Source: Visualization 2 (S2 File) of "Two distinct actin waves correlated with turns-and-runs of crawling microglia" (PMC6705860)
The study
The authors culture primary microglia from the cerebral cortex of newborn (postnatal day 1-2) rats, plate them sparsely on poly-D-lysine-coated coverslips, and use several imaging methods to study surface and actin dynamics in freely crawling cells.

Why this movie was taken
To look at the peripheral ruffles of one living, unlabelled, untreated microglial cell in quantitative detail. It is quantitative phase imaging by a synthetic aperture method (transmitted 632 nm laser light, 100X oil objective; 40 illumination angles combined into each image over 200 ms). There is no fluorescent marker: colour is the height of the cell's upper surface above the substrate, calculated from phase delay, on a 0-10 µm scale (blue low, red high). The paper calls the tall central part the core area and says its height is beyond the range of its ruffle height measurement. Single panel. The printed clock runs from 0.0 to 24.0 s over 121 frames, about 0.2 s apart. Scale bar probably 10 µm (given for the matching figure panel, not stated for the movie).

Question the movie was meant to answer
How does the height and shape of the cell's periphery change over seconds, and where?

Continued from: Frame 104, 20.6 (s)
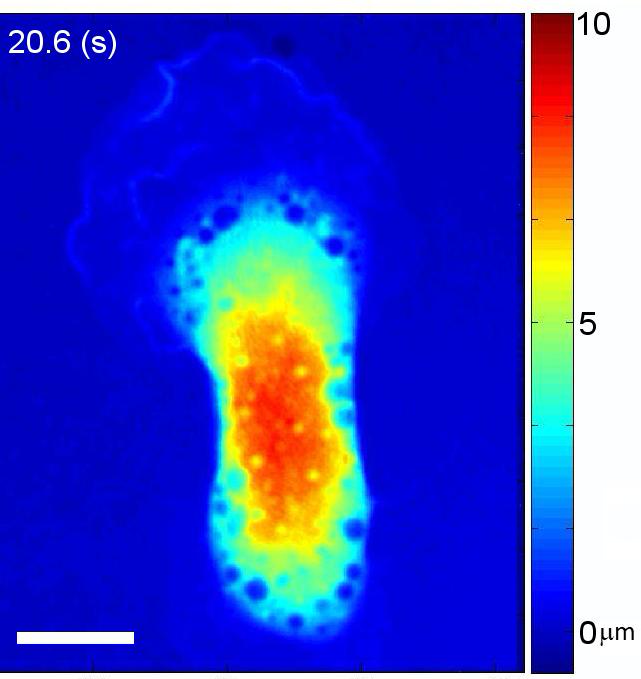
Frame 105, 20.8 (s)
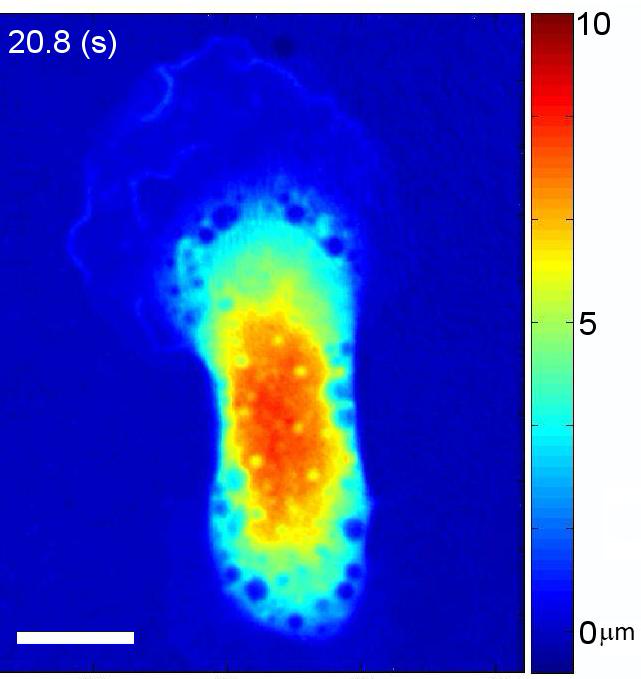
The microglial cell holds its thin lifted rims almost unchanged for 0.2 s, so the arrangement of 20.6 s is a real, if short-lived, state of the lamella rather than a one-frame fluctuation. The short shoulder ridge, the wavy outer rim on the strong flank and the hooked ridge inside it keep their positions and bends, as does the low arc beside the body. Their shared persistence suggests that cortical actin and membrane stiffness are probably supporting several separate folds at once. The hook has not joined the outer rim, so no cup is closing.

The opposite margin's crest keeps its front part but looks fainter nearer the body. The cell-free area on that side also reads lower, so relaxation there is uncertain, and the slightly lower core reading does not show thinning. The body outline and vacuoles stay in place, with no visible crawling.

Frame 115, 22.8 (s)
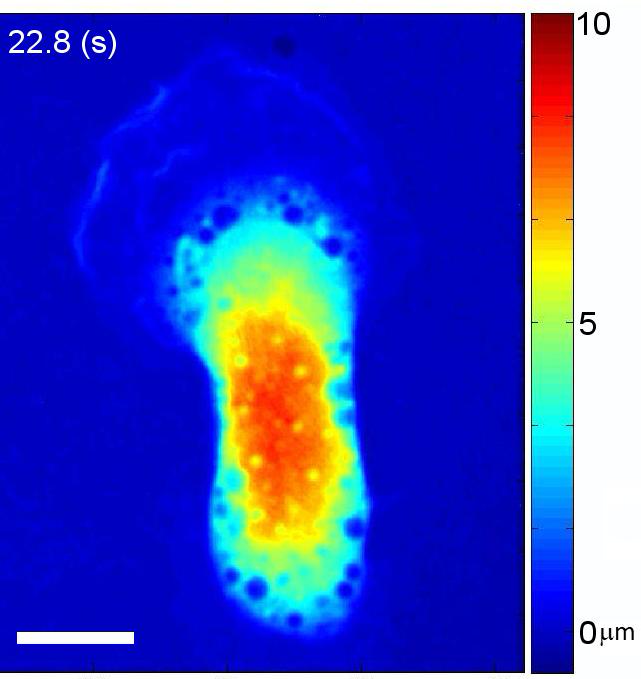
The microglial cell is gathering the separate folds on its strong flank into a long, smoother ruffle along the margin. The wavy outer rim strengthens from the start of the interval, its forward part rising from nominally 0.5 to 1.0 µm by 21.6 s while shifting inward by roughly 1-1.5 µm, if the bar is 10 µm. Its scallops smooth out by 22.8 s. The curved shoulder ridge curls into a small loop with a low centre (21.0-21.8 s), collapses into a broad patch by 22.4 s, and reforms in line with the rim at 22.8 s, leaving only a small break. Slack sheet is probably being drawn into one lifted edge, with tension along the margin straightening it. The loop leaves no low-index vesicle.

The hooked ridge inside shrinks to a short segment. Beside the body, the low arc has met the body edge around a hollow a few µm across. The arc keeps its height, but the hollow starts filling after 22.2 s, through folding together, cytoplasm spreading in or fluid trapping; these cannot be told apart. The front rim and opposite crest smooth out, and part of the front shifts about 1 µm inward, perhaps as the edge folds back; retraction is possible.

The body stays in place.

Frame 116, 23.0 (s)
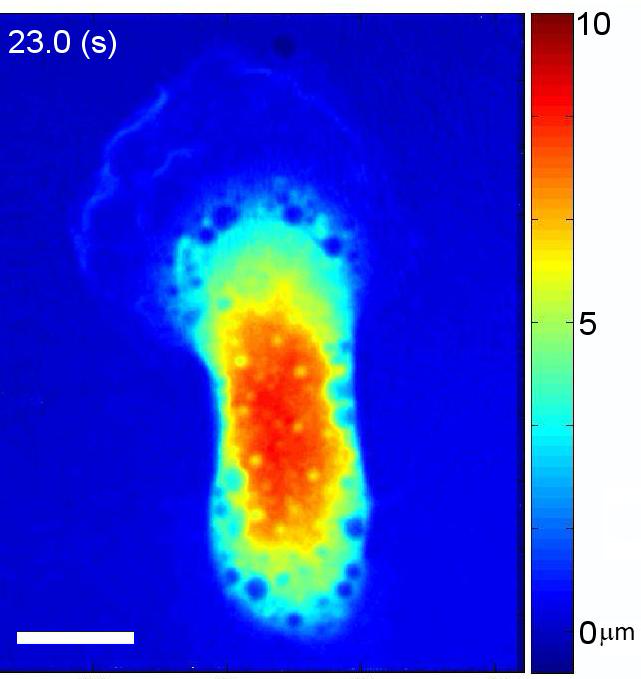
The microglial cell joins the folds on its strong flank into one lifted edge, and that edge buckles almost at once. The small break left at 22.8 s closes, so the shoulder ridge now runs into the outer rim. The smooth stretch just bodyward of the junction becomes a zigzag, with one bend displaced inward by roughly 0.5-1 µm if the bar is 10 µm. The straightening at 22.8 s was therefore brief. Slack sheet is probably crumpling where the two folds meet, since 0.2 s leaves little time for new actin to build this shape. The short ridge inside stays separate, so no cup is closing.

The crest along the front and opposite margin breaks into shorter, notched segments, perhaps by similar buckling, although the higher background there lowers its contrast. That background rise also accounts for the higher core reading, so thickening is not shown. The body outline and larger vacuoles stay in place.

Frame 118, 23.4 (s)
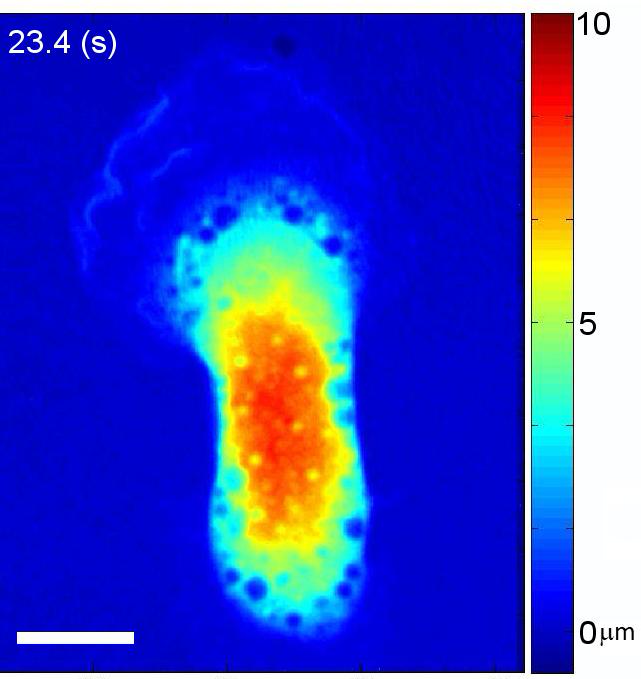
The microglial cell keeps the buckle in its joined flank ridge, so the zigzag of 23.0 s is becoming a folded crest rather than flickering away. Over 0.4 s the inward bend sharpens but advances by no more than about 0.3 µm net, if the bar is 10 µm, after a brief further excursion at 23.2 s. Farther toward the body, the crest is drawn inward by roughly 0.3-0.5 µm, giving it a more hooked shape. The shoulder arm above the bend stays continuous and nearly in place. Slack sheet is therefore probably being taken up around one weak point between better-supported stretches. A faint low rim persists outside the hook, which favours a fold moving over spread membrane, rather than whole-edge retraction.

The short ridge inside becomes smoother but remains separate. The front rim fades slightly, although its outline persists, suggesting partial relaxation there. Beside the body, the hollow between arc and body edge continues to fill, and a small low spot ringed by higher surface stays at its forward end; it could be a remnant of the fold or trapped fluid.

The core and the cell-free area beside it both read lower, so the cell has not demonstrably thinned. The body outline and larger vacuoles stay in place.

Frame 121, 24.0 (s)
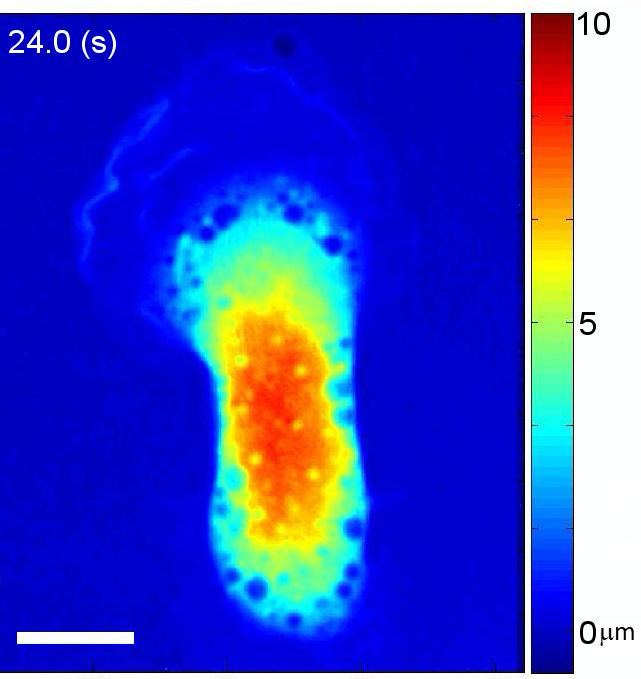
The microglial cell stops driving its flank buckle inward and raises it instead. The inward bend stays in place after 23.4 s while its crest climbs from nominally 1.1 to 1.6 µm, and the stretch bodyward of it also stands higher, in a sharper zigzag. That stretch moves outward by no more than about 0.2 µm, if the bar is 10 µm, and partly inward, so unrolling or fresh protrusion is not shown. Slack sheet is probably piling up around a supported bend.

The front and opposite rim stands slightly clearer again by 24.0 s, so the fading at 23.4 s was brief. Inside the strong flank, the separate ridge straightens and extends slightly forward but weakens. Beside the body, the former hollow is now nearly level with its rim; fluid uptake there is possible but not shown.

Over 24 s, the lamella has repeatedly raised, bent and flattened its edges without net advance of its margin. Behind it, vacuoles at the front of the body have crept forward by about 1-2 µm, roughly 0.05 µm/s, while those at the rear show no consistent forward movement: vigorous ruffling accompanies slow forward stretching of the body, not yet translocation of the whole cell.

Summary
The microglial cell continually raises, bends and flattens its thin lamella edge, probably through actin assembly, patchy adhesion and tension acting on slack sheet. From 0.8 to 6.2 s, one flank lifts ridges and folds its corner into a two-sided flap, which is gone by 6.6 s. A shoulder fold closes into a hollow ring and collapses into a patch by 10.0 s. Both margins then sweep folds inward (10.6-13.6 s). The flank fold rebuckles into an S by 15.0 s and gives way to a separate ruffle nearer the margin by 18.2 s. Thin rims outline much of the lamella at 20.6 s, and the flank rims join and crumple at 23.0-24.0 s.

Behind this, the body slowly deforms. Vacuoles at the body front move forward by mostly 1.1-2.0 µm in 24 s (bar taken as 10 µm), while rear ones show no consistent forward movement and the lamella margin shows no net advance. The core's nominal height falls by about 0.4 µm, gradually and without a matching background trend. No ruffle demonstrably becomes a macropinosome.

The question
The movie largely answers it for this cell. The height changes occur mainly along the two lamella flanks, the shoulder and the front, while the rear margin shows no comparable ruffles. The sheet is nominally 0.3-0.45 µm high; its narrow ridges are mostly 0.6-1.4 µm, with the strongest folds on both margins reaching about 1.5-1.7 µm (for example 10.0-11.4 s and 15.0 s). They change within 0.2-1 s, last seconds, and can move inward at about 1 µm/s (0.8-3.2 s) or faster in sudden buckles (13.0-13.4 s). The flap at 4.6 s, the ring at 9.0 s, the S-fold at 15.0 s, the rims at 20.6 s and the zigzag at 24.0 s show the range of shapes. Exact heights remain uncertain because the background shifts by a few tenths of a micrometre and phase mixes thickness with refractive index.

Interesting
1. Forward displacement is graded: about 1-2 µm at the body front, 0.4-1 µm mid-core and near zero at the rear, where some vacuoles on one side even move back 0.3-0.7 µm. Meanwhile the core flattens by about 5% while the body's footprint grows about 4% and its nominal volume stays within about 1%. The body may spread forward before its rear detaches. I am fairly sure of the gradient, since stage drift would move everything equally and a fixed mark outside the front moved about 0.1 µm, but less sure of the flattening, because core height lies beyond the method's ruffle range, and not of the cause. Longer tracking with myosin II inhibition and adhesion imaging could test it.

2. Folds rebuckle after sinking (13.2-15.0 s), and a new ridge rises outside one still standing (17.0 s). The sheet may keep slack membrane and weak bending sites. The sequence is clear, the mechanism a guess. Combining LifeAct, adhesion imaging and altered membrane tension could separate buckling from new polymerization.

3. Ruffles repeatedly enclose a low centre and then fill it: the shoulder ring (8.2-10.0 s), a second shoulder loop (21.0-22.4 s) and a hollow beside the body (filling from 22.4 s). None leaves a clear low-index vacuole like those crowding the lamella-body junction, although a small low spot remains beside the body. In macrophages elsewhere, most macropinosomes form when ruffles collide, and closed-looking cups collapse back if PI3-kinase is blocked (PMC8355319), so these may be failed or invisible closures. Fluorescent dextran pulse-chase, a PI3-kinase product sensor and LAMP1 labelling would help.

